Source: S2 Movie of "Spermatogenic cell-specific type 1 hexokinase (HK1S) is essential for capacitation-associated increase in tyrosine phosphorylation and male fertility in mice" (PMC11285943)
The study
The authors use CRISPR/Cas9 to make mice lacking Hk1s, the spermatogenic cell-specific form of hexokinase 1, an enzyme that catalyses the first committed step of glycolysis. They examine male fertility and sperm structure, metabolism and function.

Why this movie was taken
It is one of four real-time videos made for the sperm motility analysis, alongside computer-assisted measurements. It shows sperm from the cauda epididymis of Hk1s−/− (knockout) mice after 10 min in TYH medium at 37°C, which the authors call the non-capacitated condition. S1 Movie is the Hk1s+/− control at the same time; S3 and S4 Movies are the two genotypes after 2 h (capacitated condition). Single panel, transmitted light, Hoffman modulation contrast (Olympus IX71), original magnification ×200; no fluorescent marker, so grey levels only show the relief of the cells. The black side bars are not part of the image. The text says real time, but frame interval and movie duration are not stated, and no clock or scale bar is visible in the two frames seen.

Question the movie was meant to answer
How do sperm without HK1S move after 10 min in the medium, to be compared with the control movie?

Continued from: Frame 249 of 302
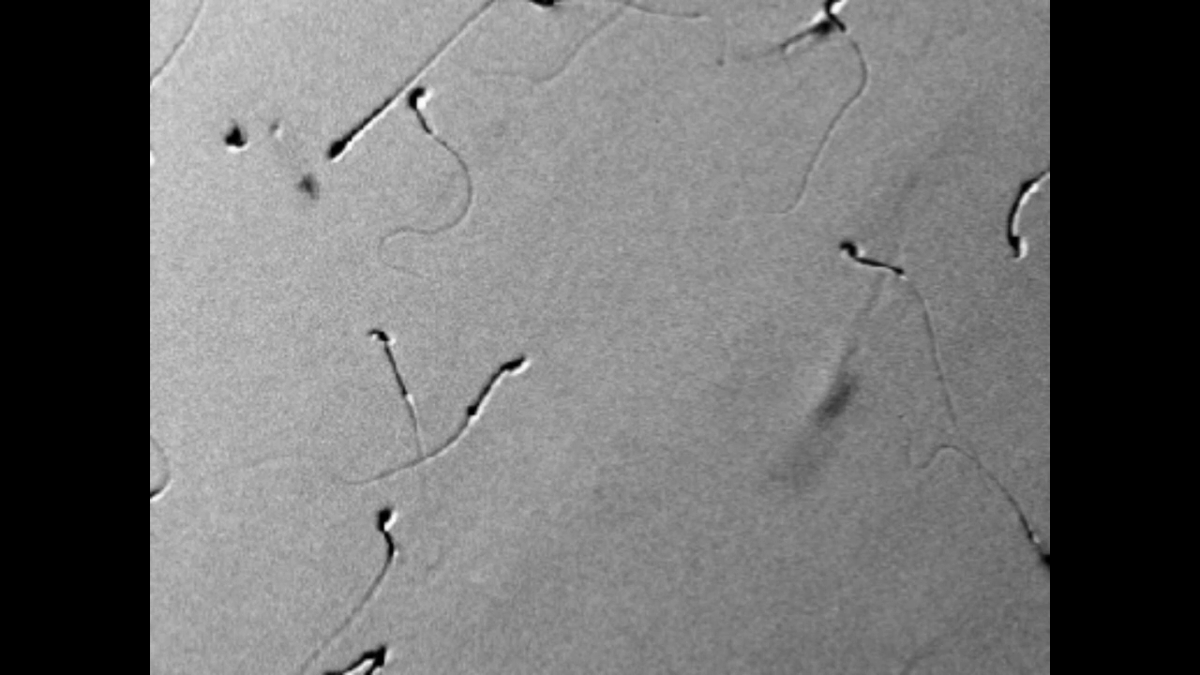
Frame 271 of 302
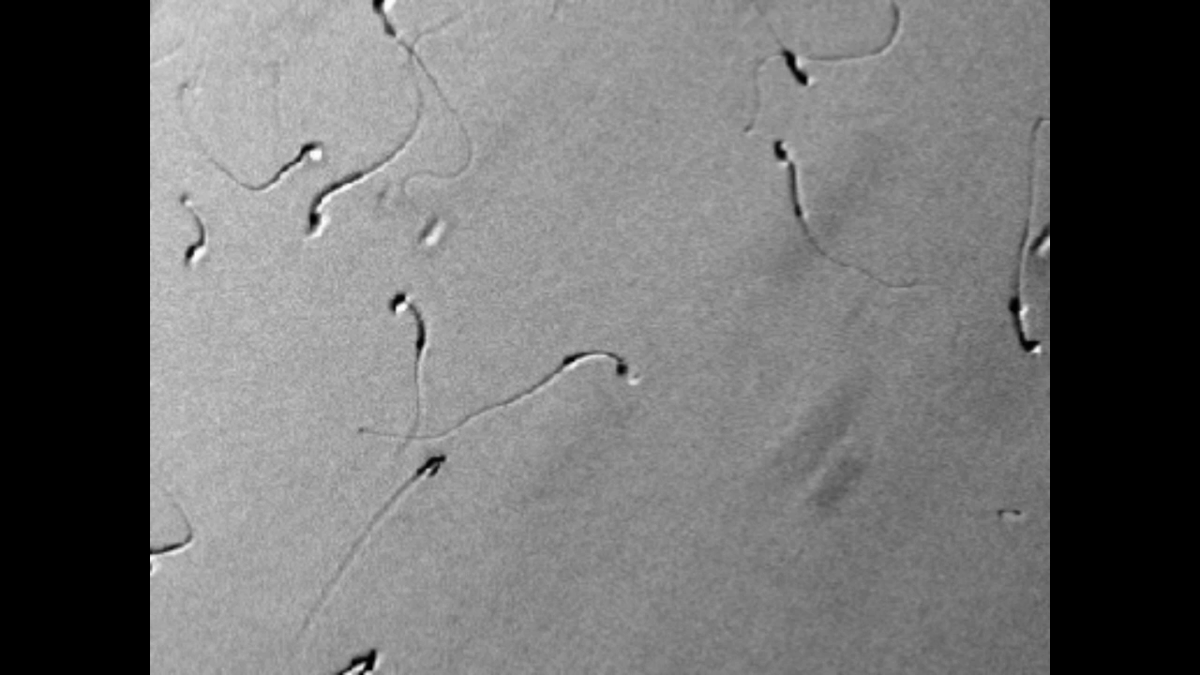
These HK1S-deficient sperm turn repeated bend reversals into substantial travel, so impaired hexokinase has not visibly exhausted the ATP used by dynein here. The left newcomer hooks its front end downward, bends up, then hooks down again; between the two matching hooks, its midpiece-end spot moves about a fifth of a cell length ahead. The right-hand sperm gains more, its spot advancing by roughly 40% of its length over the whole interval while its front end swings from side to side.

Direction varies more than activity. The upper-left cell that was almost end-on unrolls into profile, points downward, then turns through the right until it faces up-right beneath an arched tail. Uneven bending on the two sides of the axoneme, or rolling, could steer it. Its two neighbours swim in opposite directions, their tails still overlapping.

The active cell beside the rigid V pulls ahead while the V remains unchanged. Without elapsed time or the control, normal vigour still cannot be judged.

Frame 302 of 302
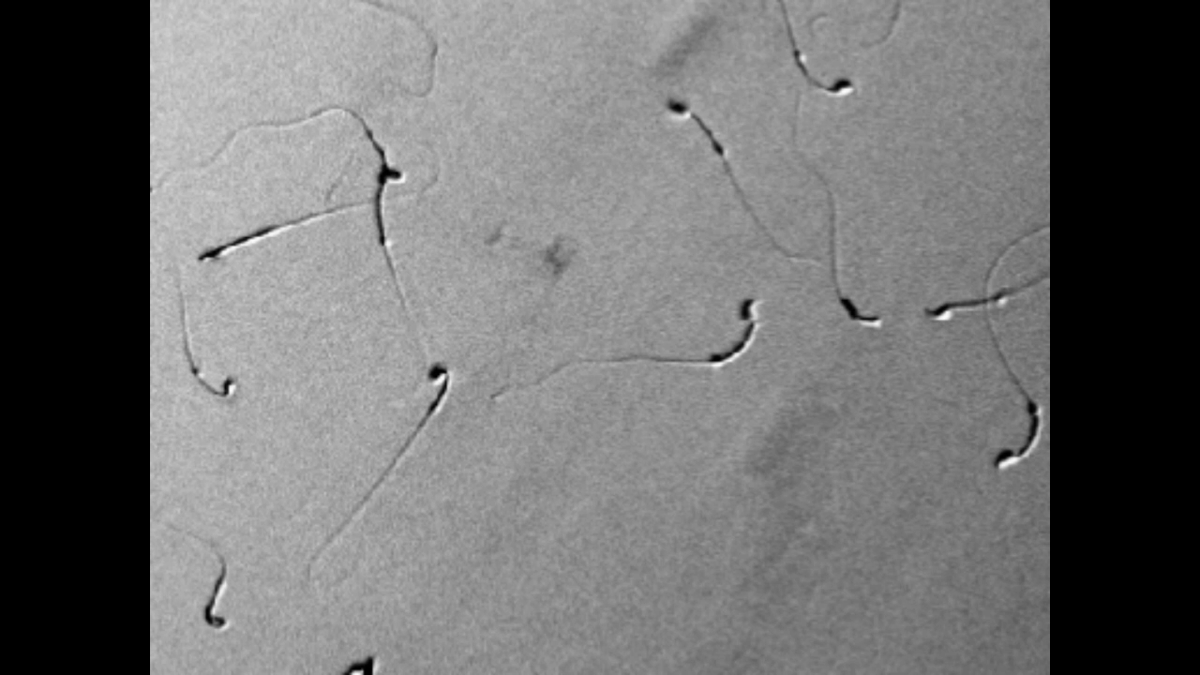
These HK1S-deficient sperm end the movie still swimming progressively, so ATP use by dynein has not outrun supply in the active cells. The left newcomer goes from a downward hook through straighter shapes to a deep upward hook, while its midpiece-end spot, a steadier marker than the recoiling head, advances by about half a cell length. The upward-pointing sperm behind it also hooks to alternate sides and moves ahead.

Neighbours keep separating. At upper right, two sperm with opposed headings overlap, then pass, the downward-pointing one travelling nearly its own length. The upper-left pair also crosses, one cell leaving leftward while the other meets the upward-pointing sperm; whether those last two heads touch is unresolved. What remains visible of the rigid V is unchanged.

Thus losing HK1S does not abolish motility after 10 min. Respiration or residual hexokinase activity could sustain it. Reduced vigour remains possible and needs the control and computer-assisted measurements; later decline needs the 2 h movies.

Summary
A mouse sperm swims when dynein slides the flagellum's microtubules, producing alternating bends. This uses ATP, made by midpiece respiration and, as other work shows, by glycolysis along the principal piece. Frame numbers stand in for times, because the interval is unknown. Without HK1S, most sperm were swimming by frame 40, while one folded cell kept its shape. At frames 50–60, bends involved the distal tail and alternated in sense. At 74–136, cells swam straight, turned or tilted through focus. From 137 to 220, similar bends gave unequal gains, with heads often recoiling within a beat. Crowded heads at 184 were apart by 196, and two sperm overlapping at 205–220 had swum clear by 239. By 302, several cells had still gained ground, one by about half its length since 271. The rigid V was shifted about but kept its shape; it is the original folded cell, almost out of view near 112. The 302 frames hold only about 64 distinct images, so the still intervals at 210 and 225 were repeated images rather than flagellar arrests.

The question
After 10 min, most HK1S-deficient sperm here are motile, and many swim progressively head-first with alternating bends along the whole flagellum. Frames 40, 74 and 112 show travel; 239, 271 and 302 show it continuing. One folded cell is apparently immotile, and I saw no sustained hyperactivation. Loss of HK1S does not abolish early motility. In the Hk1s+/− control movie (S1), sperm swim in much the same way: nine cells followed by hand here gained about one cell length per 70 frames (range roughly 50–100), against about 75 (50–105) for nine control cells. So no gross loss of progress is visible at 10 min, if both files run at the same rate. These are single fields and hand-picked cells, so a modest difference or a changed motile fraction needs the computer-assisted measurements. Images come about one every five frames, and mouse sperm can beat at about 9 Hz [PMC4354980], so beat frequency and bend travel cannot be read. Later decline needs the 2 h movies.

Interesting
1. The distal principal piece keeps bending deeply (frames 60, 184, 239). Mitochondrial ATP may reach it, or residual hexokinase may sustain local glycolysis. I am confident of the bending, but not of the source, and drag may shape the tip. Compare glucose-only with pyruvate-only medium, with respiration blocked, while tracing flagellar curvature at high speed.

2. Many cells carry a spot at the probable midpiece–principal piece junction (112, 271, 302), and one is a rigid V (1, 184, 220) whose fold lies about as far behind its head as the spots do. Similar spots appear in the control movie, so they are not peculiar to the knockout; they may be cytoplasmic droplets, reported on most cauda sperm [PMC3796460]. The V may be a hairpin from faulty volume regulation, a maturation defect or handling; hairpins are also known from another knockout [PMC10875271]. Confidence is moderate for droplets, low for the cause of the V. Count both in each genotype, add demembranating detergent to see whether hairpins open, and use electron microscopy.

3. Some sperm turn or shorten and reappear (112, 220, 271), suggesting bend bias, rolling or tilting. Normal mouse sperm roll in step with their beat, and sparse rolling changes their path abruptly [PMC4354980], so this need not be a defect. Depth movement is likely, its mechanism uncertain. Three-dimensional high-speed tracking of both genotypes could separate these.

